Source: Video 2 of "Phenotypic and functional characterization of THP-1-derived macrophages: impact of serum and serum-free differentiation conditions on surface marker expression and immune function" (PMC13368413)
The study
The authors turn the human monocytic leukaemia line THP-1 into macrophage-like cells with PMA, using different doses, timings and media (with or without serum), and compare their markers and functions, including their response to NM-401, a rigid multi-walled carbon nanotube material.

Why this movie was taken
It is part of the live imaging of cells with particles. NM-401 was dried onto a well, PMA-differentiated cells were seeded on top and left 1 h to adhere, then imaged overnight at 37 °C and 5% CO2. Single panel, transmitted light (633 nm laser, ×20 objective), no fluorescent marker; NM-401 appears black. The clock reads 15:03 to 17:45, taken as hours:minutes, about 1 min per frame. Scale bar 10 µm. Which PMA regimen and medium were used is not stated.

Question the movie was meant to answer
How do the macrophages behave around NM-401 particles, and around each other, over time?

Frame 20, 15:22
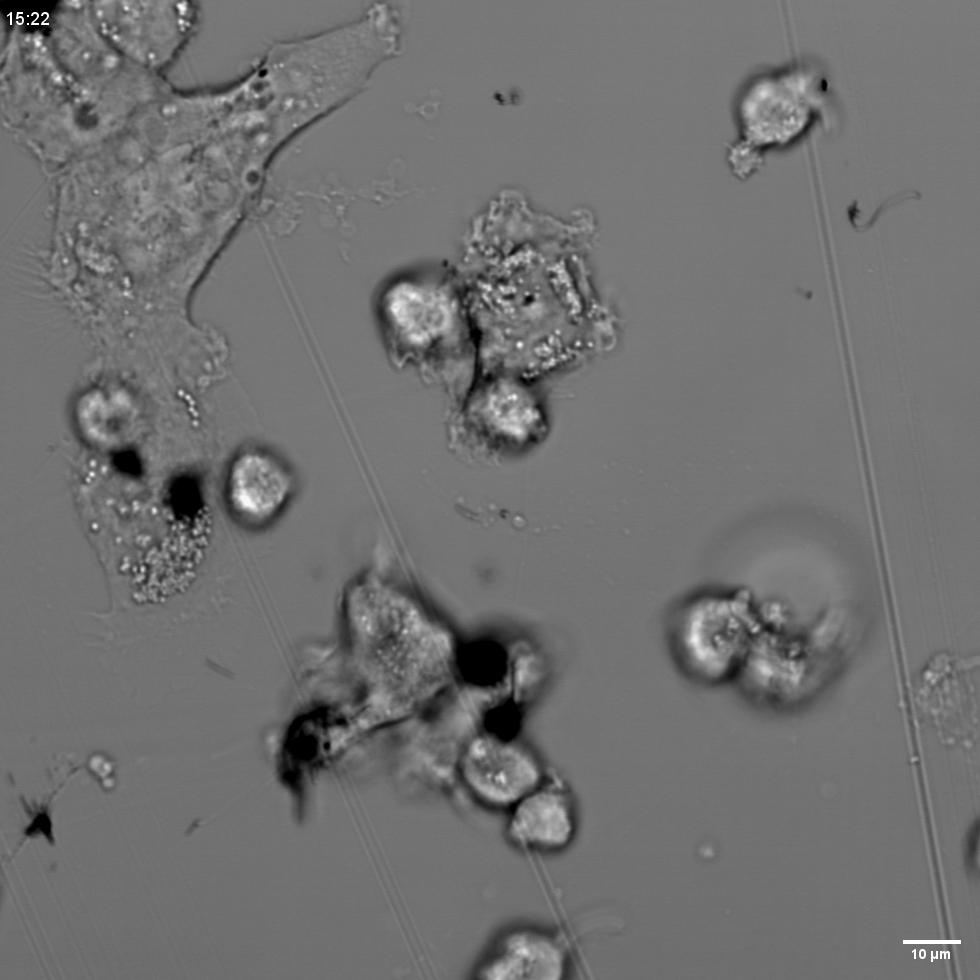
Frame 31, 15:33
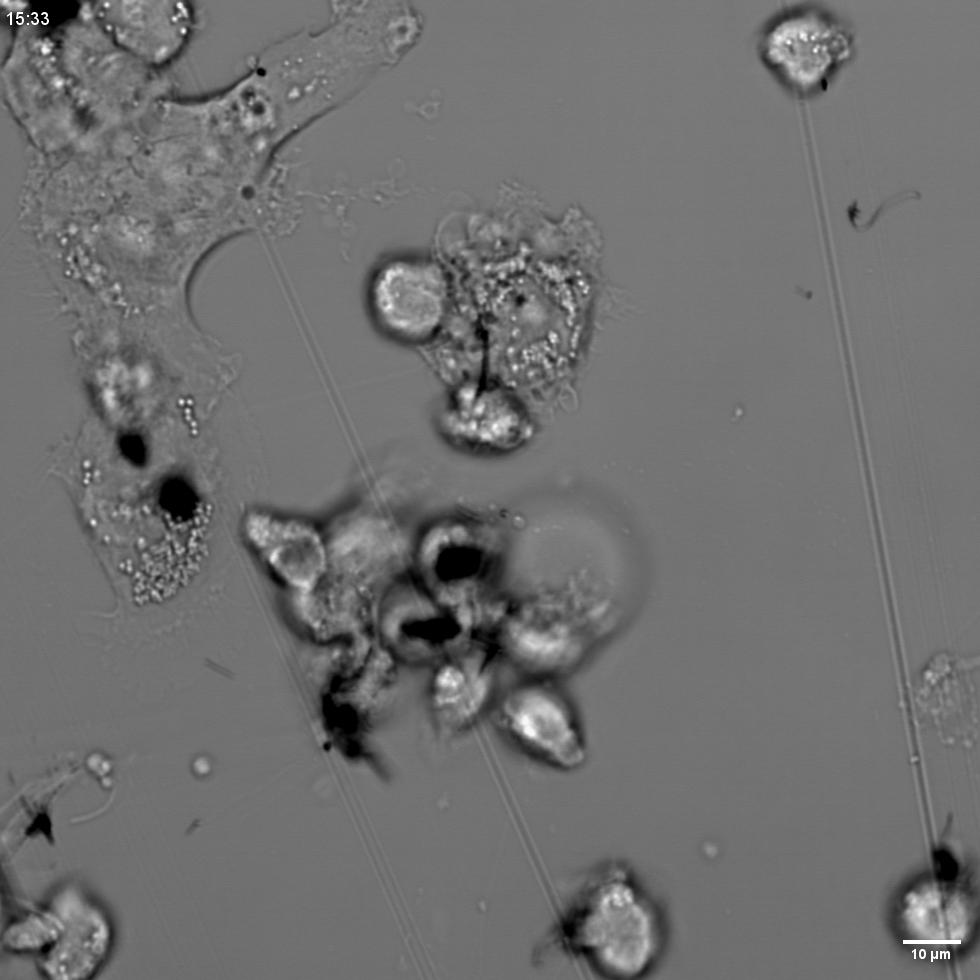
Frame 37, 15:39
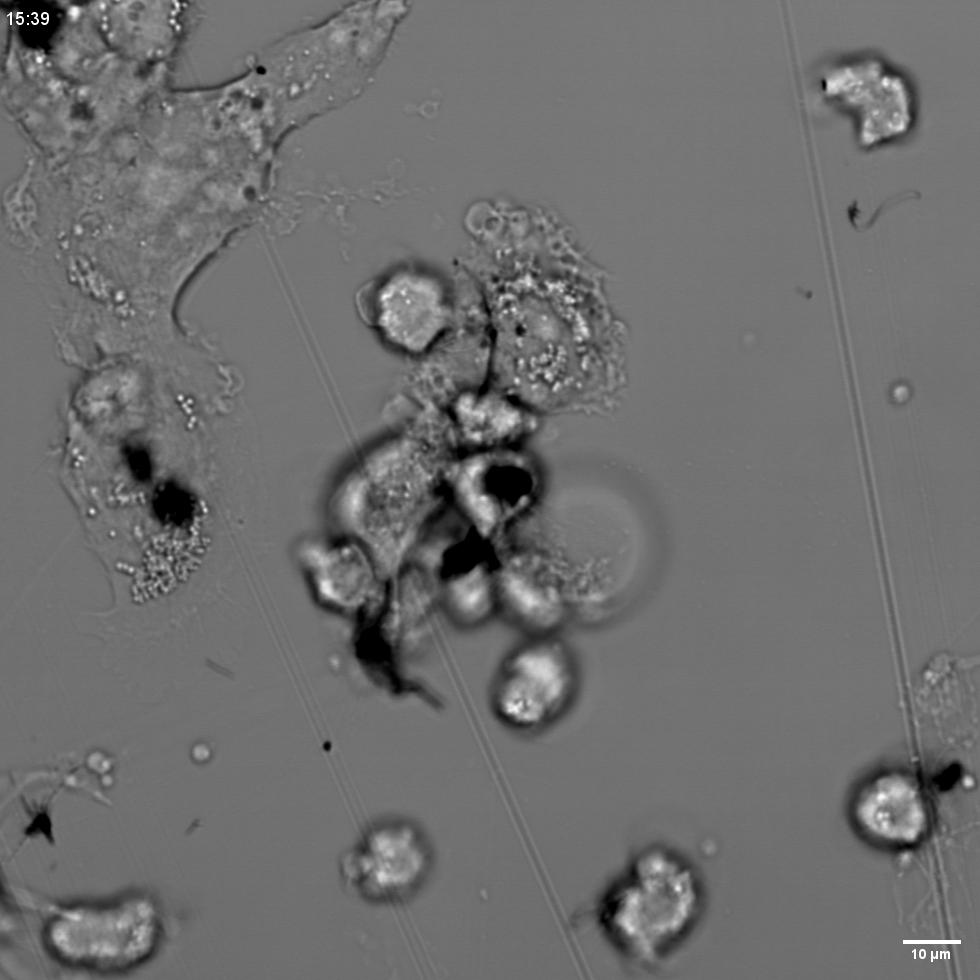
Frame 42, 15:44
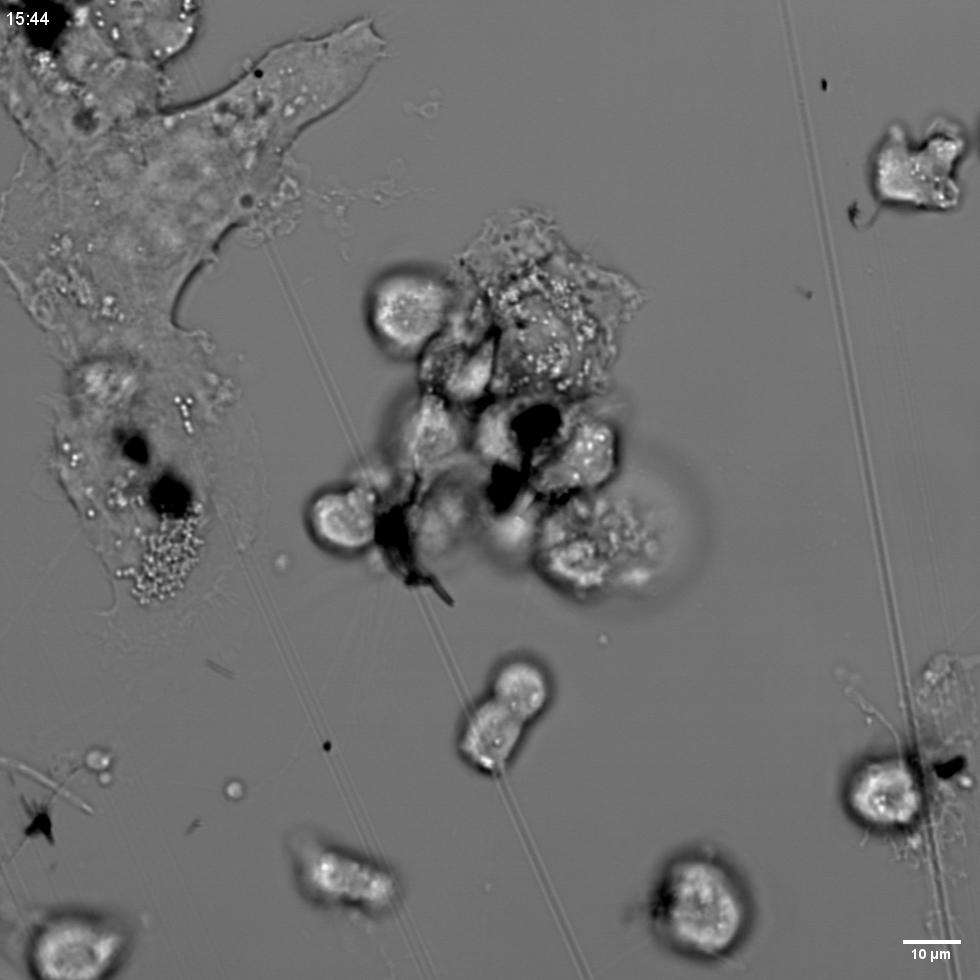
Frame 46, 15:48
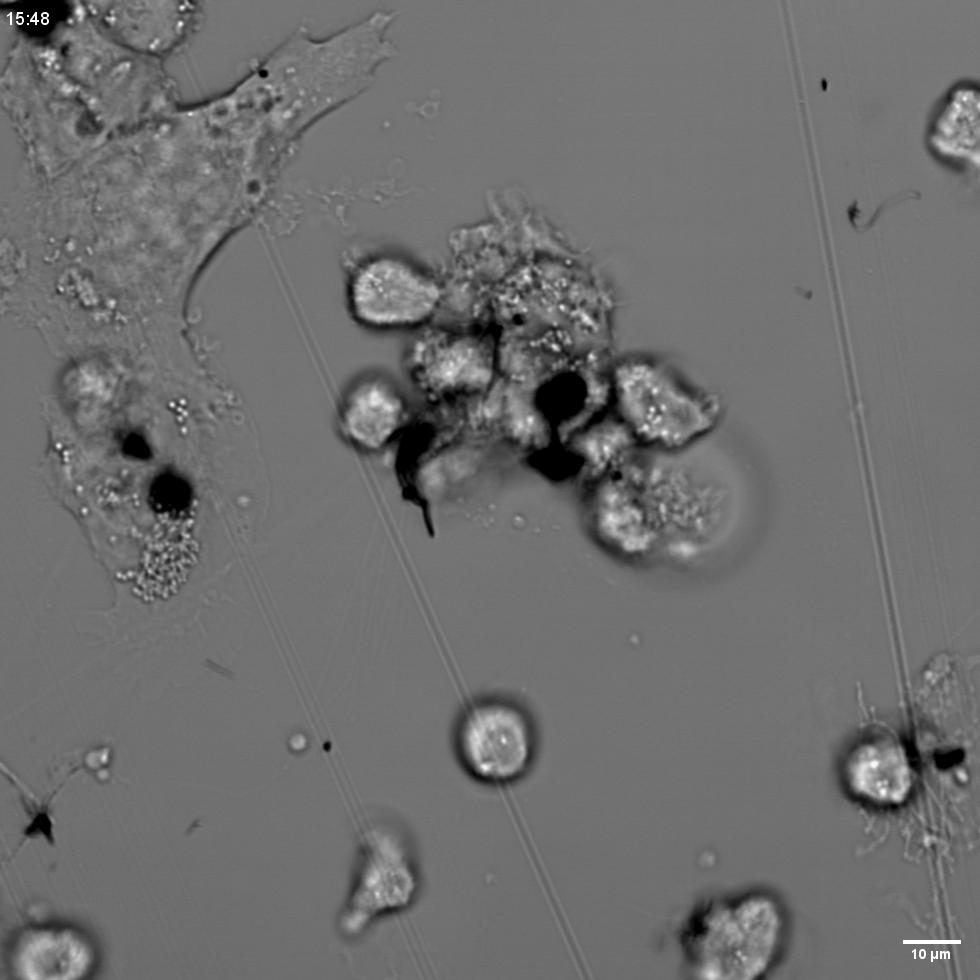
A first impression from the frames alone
Many cells held on one indigestible hub, repeatedly pulling out on stalks and snapping back. Seen: separate agglomerates brought by different cells are gathered by about 15:55. From about 16:09, several cells point away from the core with ruffled fronts while a narrowed rear or stalk converges on the black material. Most excursions end in return; the upper-pole cell does this repeatedly (16:09-16:14, 16:26, 16:48, 16:58, 17:38). Known: long rigid nanotubes can stall phagocytosis, and macrophages gather around material they cannot clear. Inference: each cell may hold a part of the hub in an unfinished cup or uropod-like grip, so its motility machinery works against its own phagocytic attachment. This would be a very early, dynamic, granuloma-like unit built within an hour. Ordinary cell-cell adhesion is the main alternative.

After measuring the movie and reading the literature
Macrophages on stalks around a nanotube clump
Human macrophage-like cells gather carbon nanotube clumps into one heap, and two of about eight surrounding cells are seen joined to it by a narrow stalk, but only one cell shows a measurable outward trip and return, and a test for it pulling the heap came out negative.

The decisive tests for this idea, an actin label at the foot of each stalk and a particle-free live movie, cannot be run here. The one test of pulling that could be run did not support it: the core's steps are not coupled to the outward cell (r=0.29, p=0.31), and core, a second engulfed ball and the cell all shift together early on. That test is weak, because it also missed the visible joint motion of core and ball.

What is seen is simpler. NM-401 starts in separate cell groups that meet at about frames 13-19, reach a spread macrophage at about frame 37 and form one mass by frames 46-59. The authors report this in Figure 8G-K and suggest partial uptake or frustrated phagocytosis. Panel J even prints the upper cell on its stalk, without comment in the passages read.

Of about eight satellites, two have in-focus stalks meeting the black material in projection. A third cell is stretched from an agglomerate before the groups merge. One cell of about eight makes a measurable outward trip and return: its centre stays 31-37 µm from the core for about 55 minutes, draws in to 24 µm, and makes one short trip to 30 and back to 26 µm. Only two of the five excursions listed by the first reader stand above marking error. Other cells crawl round the rim, leave, or drift out of focus. An unattached cell stays equally local for 104 minutes, so proximity shows little.

The likeliest cause, inferred at about 45%, is a cell polarised outward but still fixed to incompletely ingested nanotubes. Cell-cell adhesion and ordinary delayed rear retraction remain live rivals: necks appear between cells with no particle at the junction, and a rounding cell leaves a long bridge with no core. Video 1 has weak parallels: one of three cells on a neck near a shared speck, and a single cell holding a fibre in a lobe that it later retracts.

Gathering on nanotubes with incomplete uptake is known (PMC3120675), as are failed uptake of rigid fibres (PMC12998087) and reversal of migration away from an engaged target (PMC13117700). What is left as new is a live view of stalks in two cells and one return. Force, cups and a granuloma-like unit are untested.

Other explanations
(1) Cell-cell adhesion, stalks ending on the central macrophage or on cells hidden by the black mass: about 30%. For: at f28-30 a small cell joins a large one by a neck with no black material at the junction; the left cell's thread at f116-120 runs beside other cells. Against: the two best-focused stalks end at the black edge, not on a visible cell. Not excluded, for lack of depth.

(2) Ordinary rear-retraction delay or attachment to the glass, independent of NM-401: about 20%. For: a rounding cell at the left leaves a thin bridge to a flat lobe from f80 to at least f136, with no core at the junction, although the lobe contains NM-401. Against: the two stalks converge on a core that itself translates.

(3) Low motility and focus changes mistaken for tethering: about 5%. For: a free cell is equally local; several upper-cell frames are out of focus. Against: sharp parallel-sided necks in many successive frames.

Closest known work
Nearest: PMC3120675 (opened in passages). Bone-marrow macrophages attach to long MWCNTs at 30 min, aggregate over 6-24 h, show incomplete phagocytosis at 6 h, and form stable aggregates at 3-7 days. Same: several cells gather on incompletely ingested nanotubes. Left as new: only the live view of stalks, in 2 of about 8 cells, and one cell's outward trip and return.

PMC12998087 (opened in passages): live macrophages fail to take up rigid silver nanowires for over 2 h. Same: live failed uptake. Differs: one or two cells, no shared core.

PMC13117700 (opened in passages): macrophage movement reverses from a microneedle, sometimes with the extension on it still present, then returns. Same: migration away from an unfinished engagement and back. Differs: fixed opsonised needles, single cells. This makes the out-and-back trip itself less new.

PMC3546062 (opened in passages): long silver nanowires inhibit macrophage migration, by its title and abstract; nothing on stalks found.

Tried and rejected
Core pulled by the upper cell: my a check figure (13.9 µm toward it) looked supportive, but a separate engulfed ball and the cell itself moved the same way, and step coupling was not significant; withdrawn. The coupling test is weak, since the cell track is interpolated from 2-frame hand marks, and core against ball, which visibly move together at f67-100, also gave no step correlation (r=0.08, p=0.64); so it fails to support pulling rather than disproving it.

Radial-extent map: merged with a neighbouring cell, rejected. Satellite proximity as evidence: rejected, since a free cell is equally local. 'Repeated snapping back' by several cells: rejected on count. 'Granuloma-like within an hour': rejected; the clock is 15-17 h, which Figure 8 treats as hours after exposure, and no granuloma marker exists. Literature searches in checks gave no closer match.

